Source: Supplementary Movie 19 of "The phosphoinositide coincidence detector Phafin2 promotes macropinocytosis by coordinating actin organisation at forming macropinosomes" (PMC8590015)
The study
The authors film cultured human cells to study Phafin2, a protein with two lipid-binding domains (PH and FYVE), and ask what it does in macropinocytosis, the actin-dependent uptake of extracellular fluid, and whether it has any influence on the actin cytoskeleton.

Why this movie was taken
It is part of a set testing how a truncated Phafin2 lacking its acidic C-terminal tail (Phafin2ΔC), when overexpressed, relates to cell shape and actin. The cells are live RPE1 cells (immortalised human retinal pigment epithelium). From the matching figure, green should be Phafin2ΔC-GFP and red Lifeact-SNAP, a label for filamentous actin; the colours are not labelled in the frames. Single merged panel, deconvolved live fluorescence imaging, one image every 5 s, 121 frames, no printed clock. Scale bar 10 µm. Cells in this study were usually stimulated with hepatocyte growth factor just before imaging; this is not stated for this movie.

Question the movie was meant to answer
What do the shape, edges and actin of a cell overexpressing Phafin2ΔC look like over time, and where is the green protein found?

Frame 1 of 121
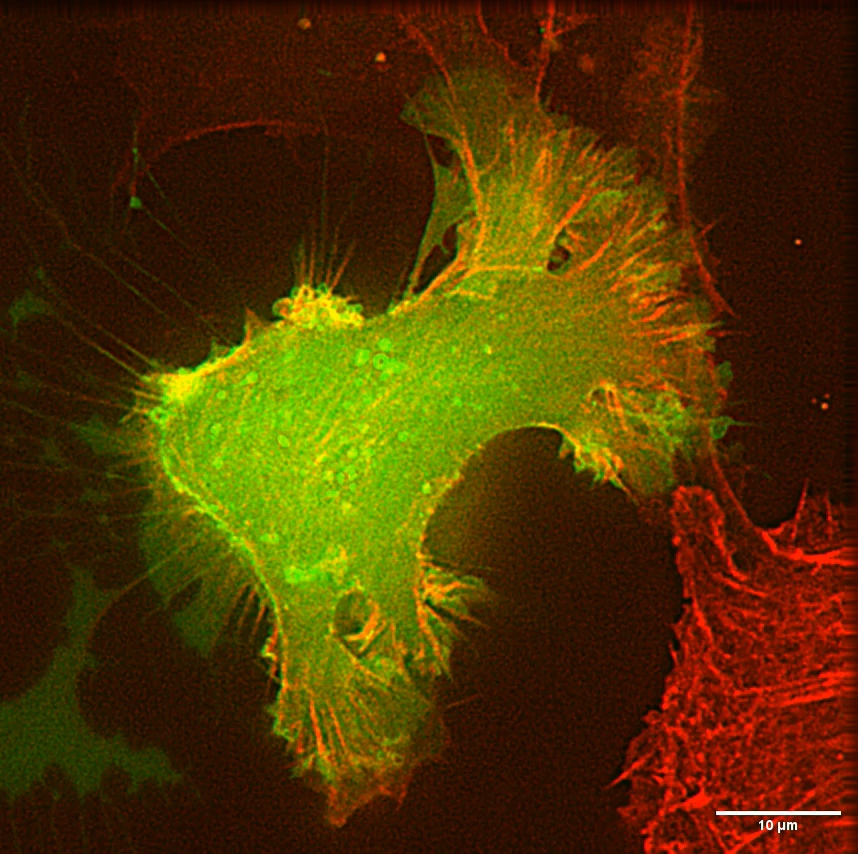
Phafin2ΔC appears here both throughout the cytoplasm and on the rims of small vesicles, in an RPE1 cell drawn out into several broad arms. These rings, mostly about a micrometre across and scattered through the cell body, are probably endosomes or macropinosomes. In other work, the FYVE domain binds PI3P on such membranes, while the acidic tail restrains PI3P binding by the PH domain [PMC9324892]; a vesicle rim signal is therefore compatible with losing the tail. In macropinocytosis, branched actin pushes membrane up into ruffles that close around fluid, and the new vacuole must then shed its actin and move inward.

Lifeact shows the cell's actin organised by region: thick radial bundles fan through the upper lamella and lower arm, bundles or cables follow the concave edges between arms, which probably carry tension, and crumpled ruffle-like clusters rich in both proteins sit along the upper left margin. Thin strands trailing from the left side look like retraction fibres, suggesting the cell has withdrawn there. A rounded gap interrupts the lower arm, flanked by actin bundles.

The neighbour at lower right has dense actin and little detectable Phafin2ΔC. A dim, actin-edged sheet protrudes beyond the tip of the lower arm with about half the arm's Phafin2ΔC relative to Lifeact, so it may belong to another, weakly expressing cell lying against it. One still frame cannot attribute any of these differences to the truncation.

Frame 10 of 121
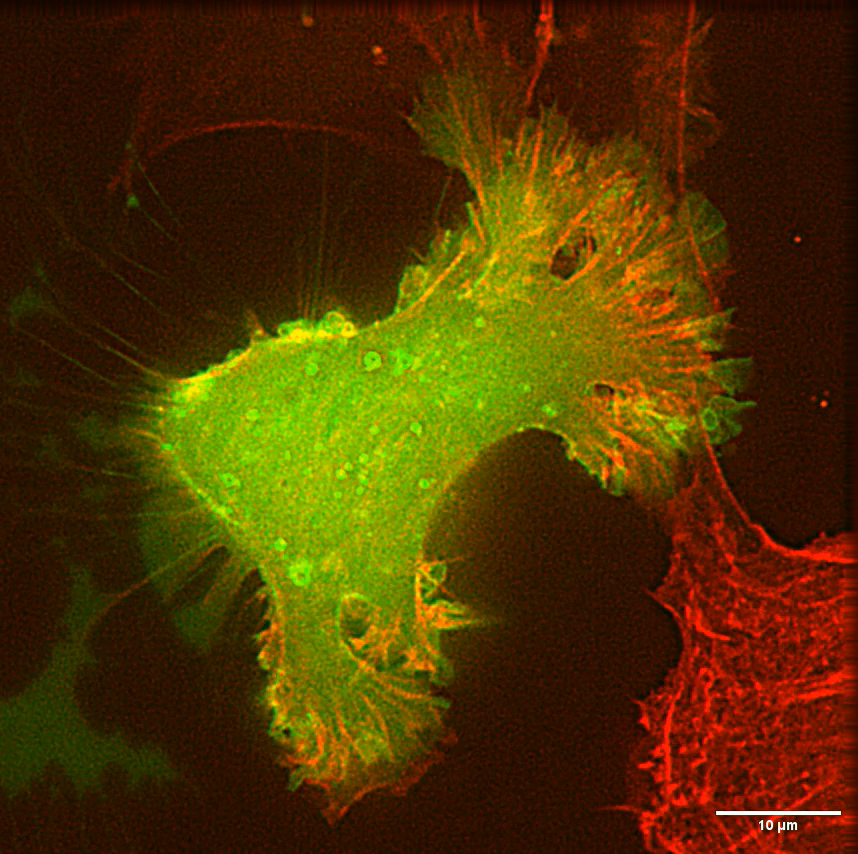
The cell remodels its edges within 45 s while its arms and tensed concave margins hold position, so this is local ruffling and retraction rather than whole-cell movement. Along the upper concave margin, a thin veil held out on strands loses its outer attachments and collapses inward, ending as a ruffled fringe against the actin cable; tension in the cortex probably pulls it in. The crumpled left cluster also flattens into a band bearing small rounded, Phafin2ΔC-rimmed folds. On the opposite side, thin flaps extend past the radial bundles. They carry Phafin2ΔC but comparatively little Lifeact, which may simply be cytoplasmic protein filling a sheet or bleb.

The gap in the upper lamella widens between actin bundles, while another near the lower right opens and then shrinks, suggesting dynamic openings under tension, although vacuoles remain possible. Phafin2ΔC now marks distinct vesicles near the upper centre and lower arm; their origin from closing ruffles is not visible. The neighbour lacking detectable Phafin2ΔC also reshapes its edge, so motility alone cannot be assigned to the truncation.

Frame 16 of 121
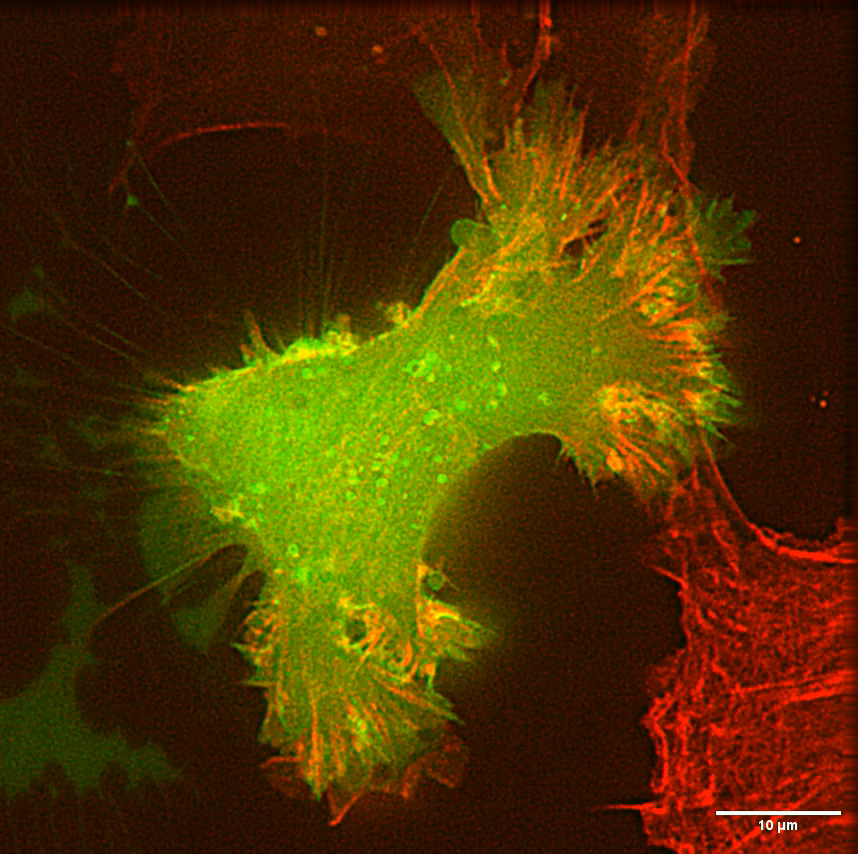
The cell keeps turning over its margins and filling its openings, and over these 30 s its arms hold their overall layout. The gap in the upper lamella, which widened earlier, now narrows step by step until Lifeact-positive strands cross it. The smaller one lower right disappears beneath a crumpled cluster rich in actin and Phafin2ΔC. Membrane and actin probably advance from the rims, which favours transient openings in a thin lamella over stable vacuoles.

Along the upper concave margin, the cell draws its remaining veil flat against the actin cable, then a smooth, rounded, Lifeact-poor bulge appears at its upper end within about 5 s. That speed and shape suggest a pressure-driven bleb, though a folding ruffle could look similar. The outermost right flap becomes fringed with spikes, perhaps because its membrane withdraws between adhesions.

Phafin2ΔC still marks small vesicles, but the large central ring loses its clear outline by the third frame; moving out of focus could explain this as well as lost binding. No ruffle is seen closing into a vesicle.

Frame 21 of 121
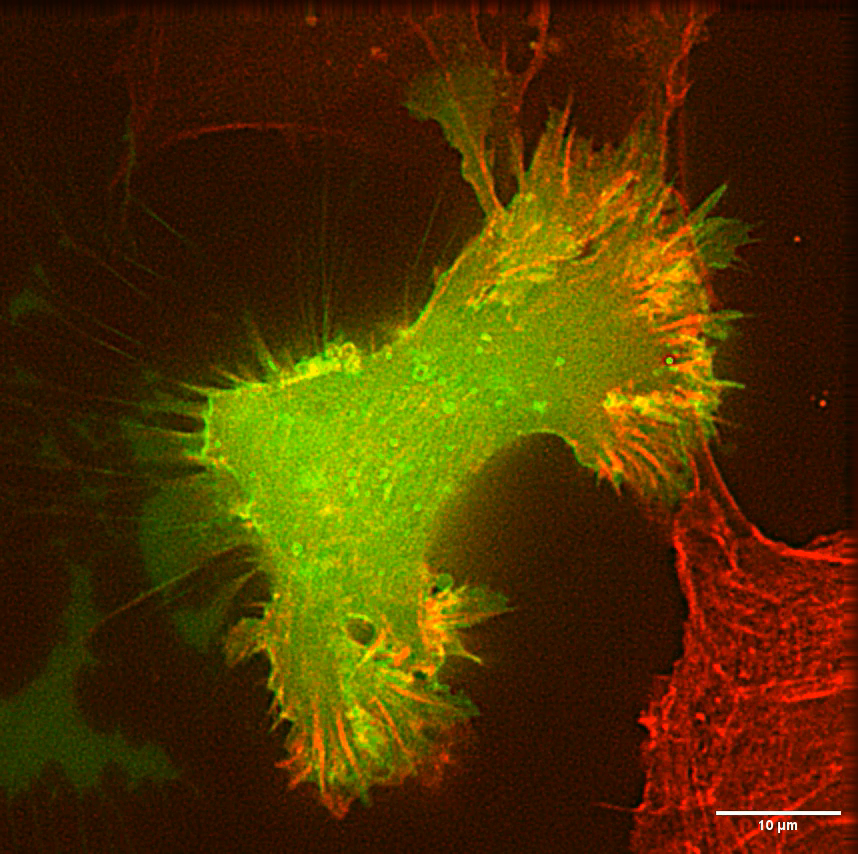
The cell now retracts its left tip quickly, by roughly 3 µm in 25 s, while ruffling continues on the other arms. The blunt tip gives way to a sharp margin that bows inward between thin strands still reaching outward, as expected when cortical tension pulls membrane back between remaining adhesions. Phafin2ΔC brightens to about 1.4 times the adjacent cytoplasm in a thin line along the new edge, without a matching Lifeact peak by the last frame; binding to plasma membrane fits this, though membrane folds could add to it.

At the ruffling right margin, a knot rich in Lifeact and Phafin2ΔC resolves within about 5 s into a Phafin2ΔC ring under 1 µm wide. Over 10 s it moves about 1 µm inward while its Lifeact falls almost to the surrounding level. Inward movement with actin loss is what a newly internalised macropinosome would do, but closure is not resolved and no fluid tracer confirms uptake.

The upper lamella shortens, leaving its outer flap on a narrow, actin-lined stalk, and the bleb-like bulge is drawn back within about 15 s. Its gap shrinks to a slit. The lower arm's gap instead persists and becomes smoother and rounder, so a vacuole remains possible there. Beside it, the edge sends out a new spiked flap, showing that protrusion and retraction are controlled locally.

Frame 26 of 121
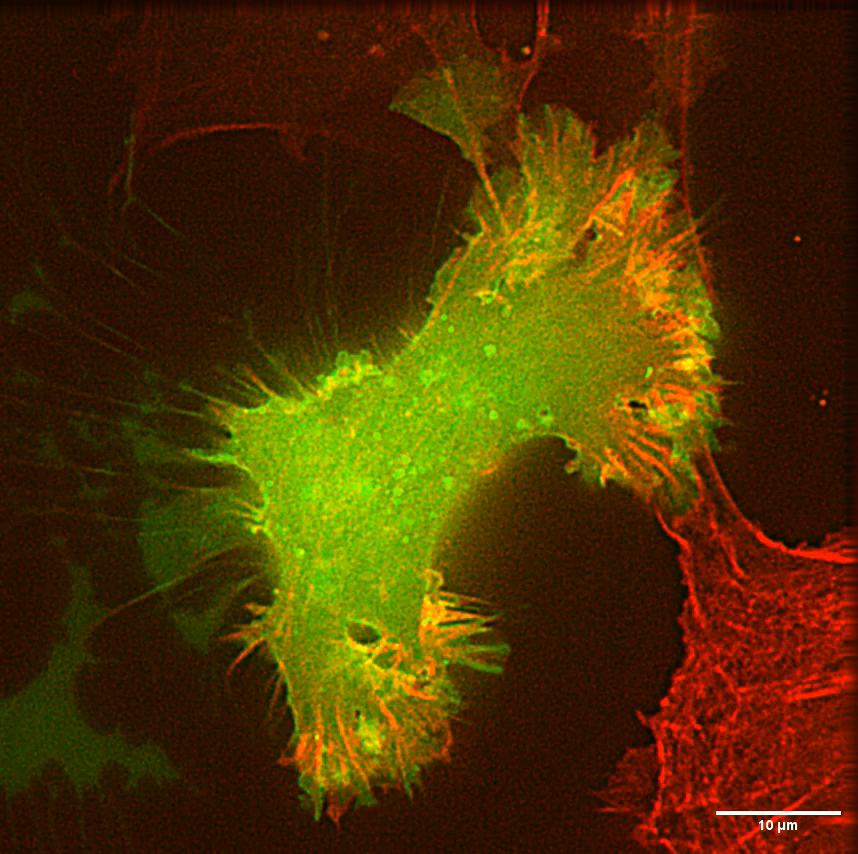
The cell's two ends now behave oppositely: the upper arm spreads while the left tip withdraws about another 2 µm over 25 s. In the upper arm, membrane fills in between actin spikes, so a jagged margin becomes broad, scalloped lobes ribbed by Lifeact-positive bundles. Branched actin assembling between the bundles probably drives this. The outer edges of the lobes carry Phafin2ΔC but little Lifeact, which may just be cytoplasm filling thin sheets. Membrane also spreads outward past the actin cable along the upper concave margin, so that border is not purely contractile.

The lower arm does the reverse on its left side, losing the web between its spikes. On its right, a rounded flap extends and then narrows to a finger within about 5 s, suggesting folding or retraction.

The upper gap reopens from its slit and a new one appears in the lower right cluster, again favouring transient openings there; the lower arm's gap persists.

At the right margin, the small Phafin2ΔC vesicle moves farther into the lamella, and a second one, with little Lifeact, emerges from the ruffles behind it and travels about 2 µm inward over 20 s while elongating. Two vesicles leaving the same ruffle zone suggest repeated uptake, although the closing cup itself is not resolved.

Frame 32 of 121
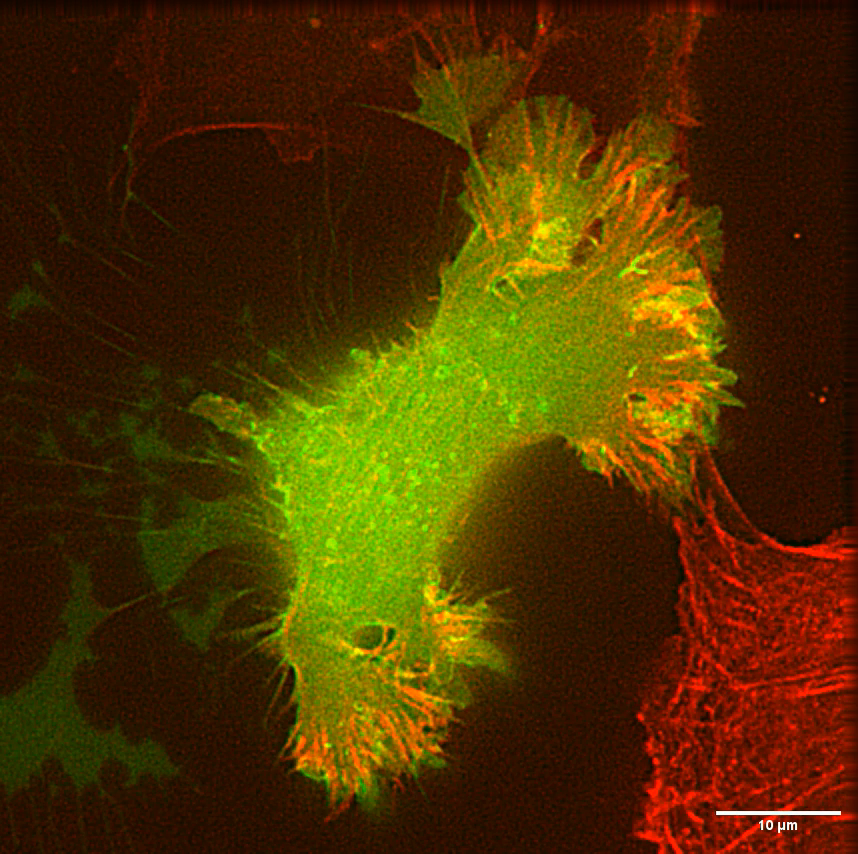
The cell keeps shifting toward its upper arm while the left margin creeps inward by about another 1 µm over 30 s. In the upper arm, the jagged lobes round into smooth fans and a new lobe emerges on the right, consistent with branched actin filling in between the bundles. The left tip is not purely passive: a crumpled flap is pushed out from it, so ruffling continues in the retracting region.

The lower arm cycles fastest. Its right-hand finger sharpens into a spike within about 5 s, while a thin Phafin2ΔC-containing, Lifeact-poor sheet spreads below it, folds and shrinks. Its blurred outline suggests it lifts off the substrate, as a ruffle would, but it does not visibly seal into a vacuole.

Near the deep concave edge, Phafin2ΔC vesicles line up, briefly resemble a connected chain, then cluster; docking, tubulation or simple overlap could explain this. Behind the right ruffles, the second vesicle that came in from the margin stretches into a curved rod and briefly carries Lifeact, and in the last frames a longer, branching Phafin2ΔC strand appears, so tubulation is likely there. A rimmed ring opens in the upper arm, either a cup or another gap. The lower gap persists, now edged by Lifeact strands.

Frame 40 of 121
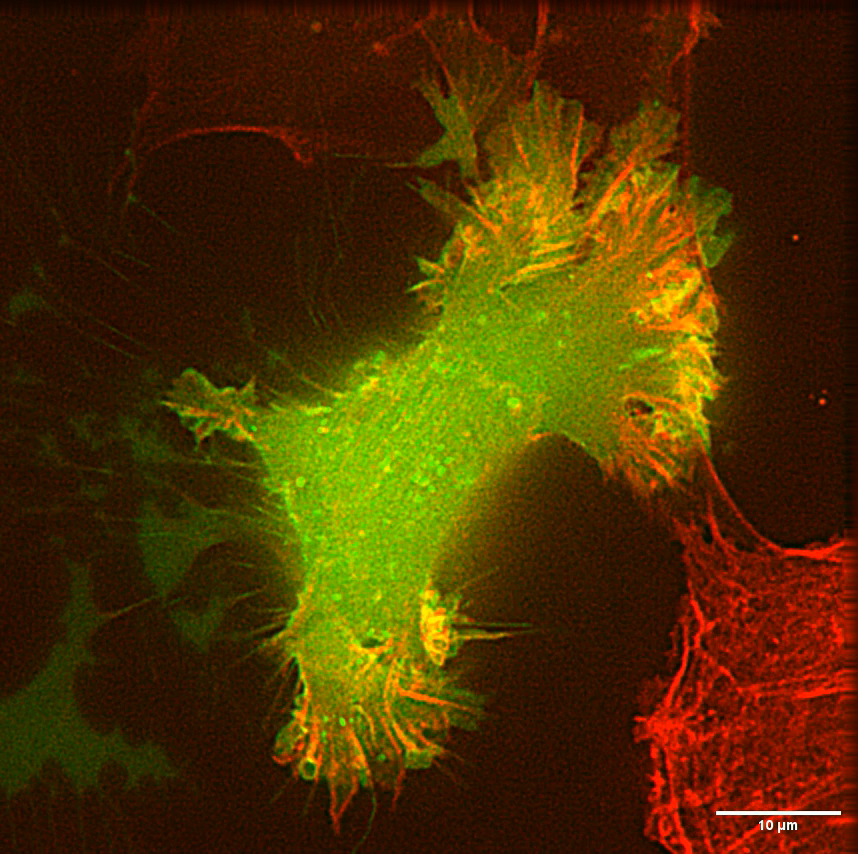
The lower arm's right margin goes through what looks like a cycle of blebbing and recovery. Its spiked flap collapses within about 15 s into a row of smooth, rounded lobes roughly 1–2 µm across. At first the outer ones are Lifeact-poor; over the next 10–20 s their rims gain Lifeact and they shrink into a compact cluster. That order suits pressure-driven blebs on which a contractile cortex reassembles, though curling ruffles are possible. Club-shaped blebs also swell at the arm's tip; on one, the Phafin2ΔC rim is about twice as bright as the interior, which suggests that part of the protein binds the plasma membrane. Thin spikes then reach about 6 µm outward within 15 s, probably filopodia or a folded sheet.

The lower arm's gap shrinks to a slit, weakening the vacuole reading. Bundles replace the upper ring and gap as new spiked flaps spread on that arm's left side. The left tip extends a crumpled flap on a narrow stalk even as the margin below retreats.

Behind the right ruffles, a straight Phafin2ΔC rod about 3 µm long, with Lifeact only at its outer end, points into the cell for some 30 s; it could be a membrane tubule or a fold seen edge-on. The neighbour without detectable Phafin2ΔC also builds an actin-rich cluster at its edge.

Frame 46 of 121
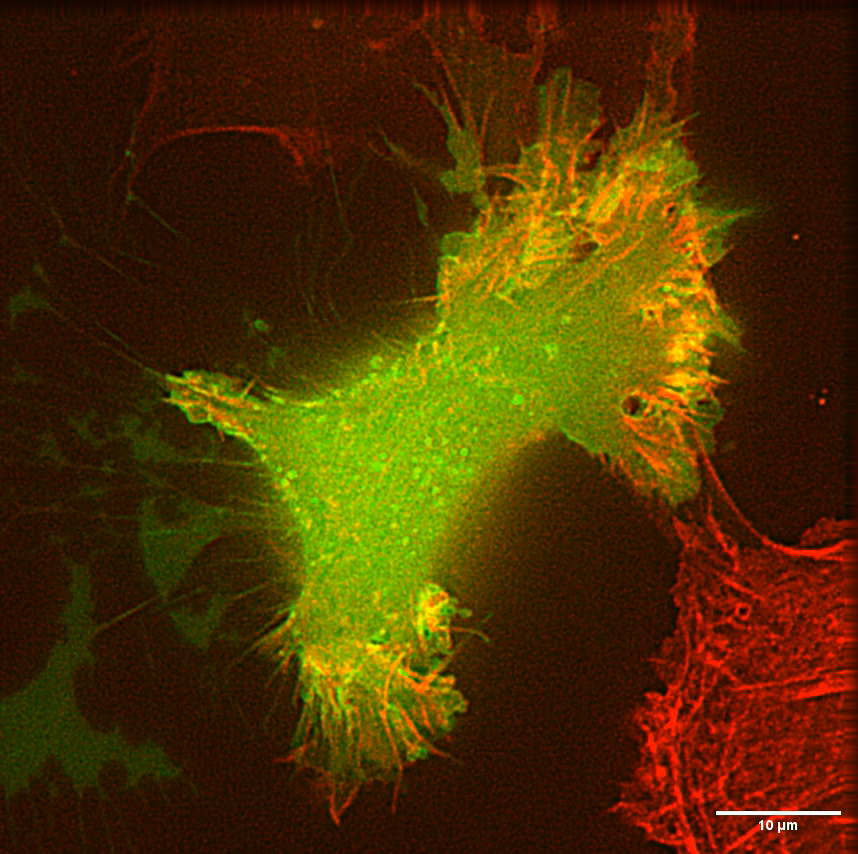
The cell consolidates its upper arm over these 30 s while the end of its lower arm begins to withdraw. Along the upper arm's left side, the spiked flaps pull back about 2 µm and leave a small Phafin2ΔC-containing remnant on a strand, while smooth, Lifeact-poor lobes swell between the remaining spikes. Local detachment followed by blebbing or thin-sheet spreading could explain this. Behind them, once roughly parallel bundles become a crossed, crumpled mesh, probably from ruffles folding back and actin being drawn inward. The right flap tapers into a point reaching about 3 µm farther out.

A gap roughly 2 µm across opens beside the mesh within about 10 s and persists, while the lower right opening becomes round with a Lifeact rim. Tension could round such openings, but cups or vacuoles remain possible.

The lower arm's end retreats by about 2–4 µm, uncovering more of the dim, Lifeact-edged sheet beneath it, and the slit disappears under an actin-rich band that gathers behind the retreating edge. Contraction after loss of adhesion at the tip would explain both.

One Phafin2ΔC vesicle near the deep concave edge persists throughout without visible Lifeact enrichment, so it probably is not a newly formed, actin-coated macropinosome. The neighbour also advances a frayed edge.

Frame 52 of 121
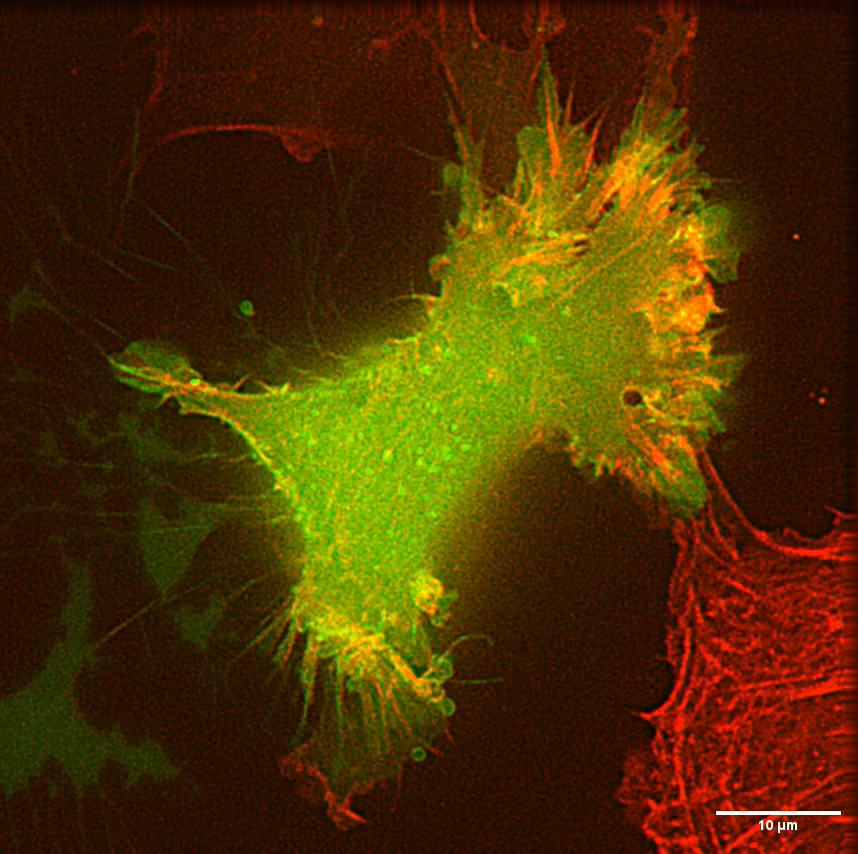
The left tip reverses its retraction, reaching about 4–5 µm outward in 30 s. A Lifeact-rich core runs along it while a smooth, Lifeact-poor flap swells beside its end, so bundled actin probably supports the extension while membrane spreads or blebs around it. Earlier withdrawal here was therefore not lasting rear retraction.

The lower arm does the opposite and retracts, its end pulling back another 4–5 µm. An actin band thickens across its base as the edge comes in, and parallel Phafin2ΔC strands stay stretched over the ground it leaves, as retraction fibres would. The dim sheet now exposed was already in place under the arm: it keeps its own scalloped, Lifeact-positive border and does not move with the arm, so it probably belongs to another, weakly expressing cell, although a thin attached remnant of the arm is possible. A small bleb at the arm's edge is left behind and becomes a free Phafin2ΔC ring about 0.8 µm wide.

A similar ring now sits well outside the upper concave edge, where the cell had left a remnant, so ring shape alone does not identify an endosome. In the upper arm, crossed bundles realign into spikes and its pointed right flap becomes a rounded lobe. The lower right opening persists but shrinks. The neighbour withdraws part of its frayed edge.

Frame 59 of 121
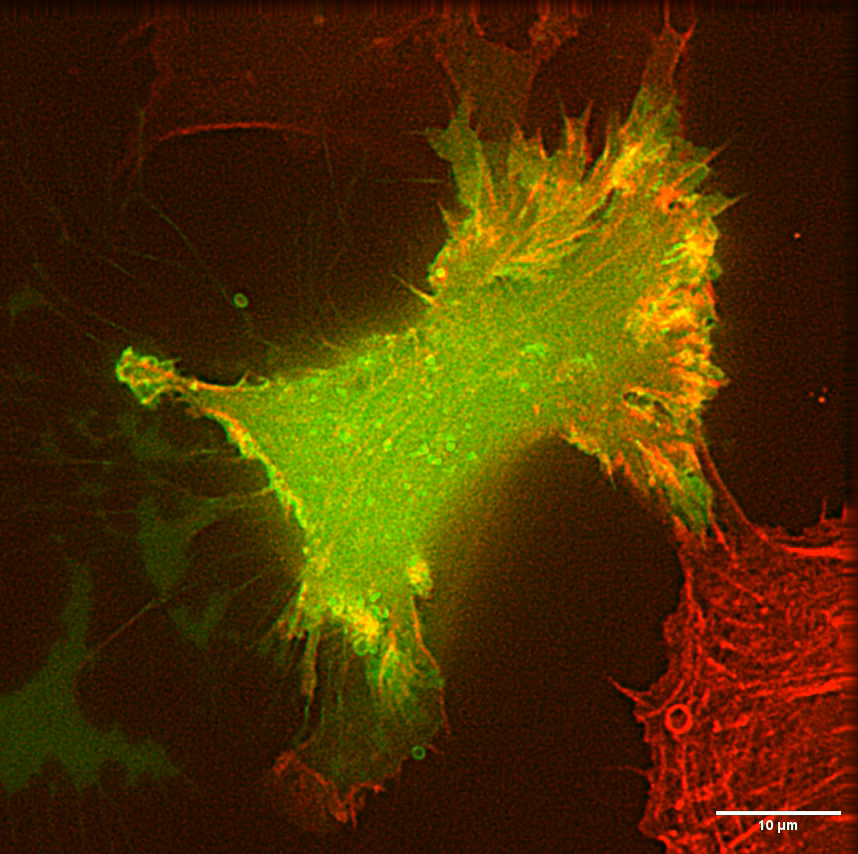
The neighbour lacking detectable Phafin2ΔC forms two Lifeact rings just inside its edge. The first appears about 15 s in and fades within 10–20 s; some 6 µm away, a second, about 2 µm across, becomes clear midway through these 35 s and persists. They could be actin-coated macropinosomes or cups seen end-on, but no ruffle is seen sealing around them. Actin rings can therefore form without detectable Phafin2ΔC.

In the overexpressing cell, the left tip stops extending. Its smooth flap collapses within about 15–25 s into a convoluted knob edged with Phafin2ΔC, where folded membrane and plasma-membrane binding could both contribute. The upper arm's left flap spreads roughly 2–3 µm as the long gap behind it closes, while smooth flaps on its right withdraw into actin-rich folds. Lifeact strands distort the round lower right opening into a slit, weakening the vacuole reading.

The lower arm goes on retracting, by up to another 2–3 µm, as its actin band compacts inward and Phafin2ΔC rings gather beside it; blebs, folds or vesicles are all possible. It has now withdrawn about 10 µm in all. The dim sheet stays in place with its own border, and sends out a ruffle that carries Lifeact but very little Phafin2ΔC, unlike the Phafin2ΔC-rich flaps of the arm. That supports a separate, weakly expressing cell.

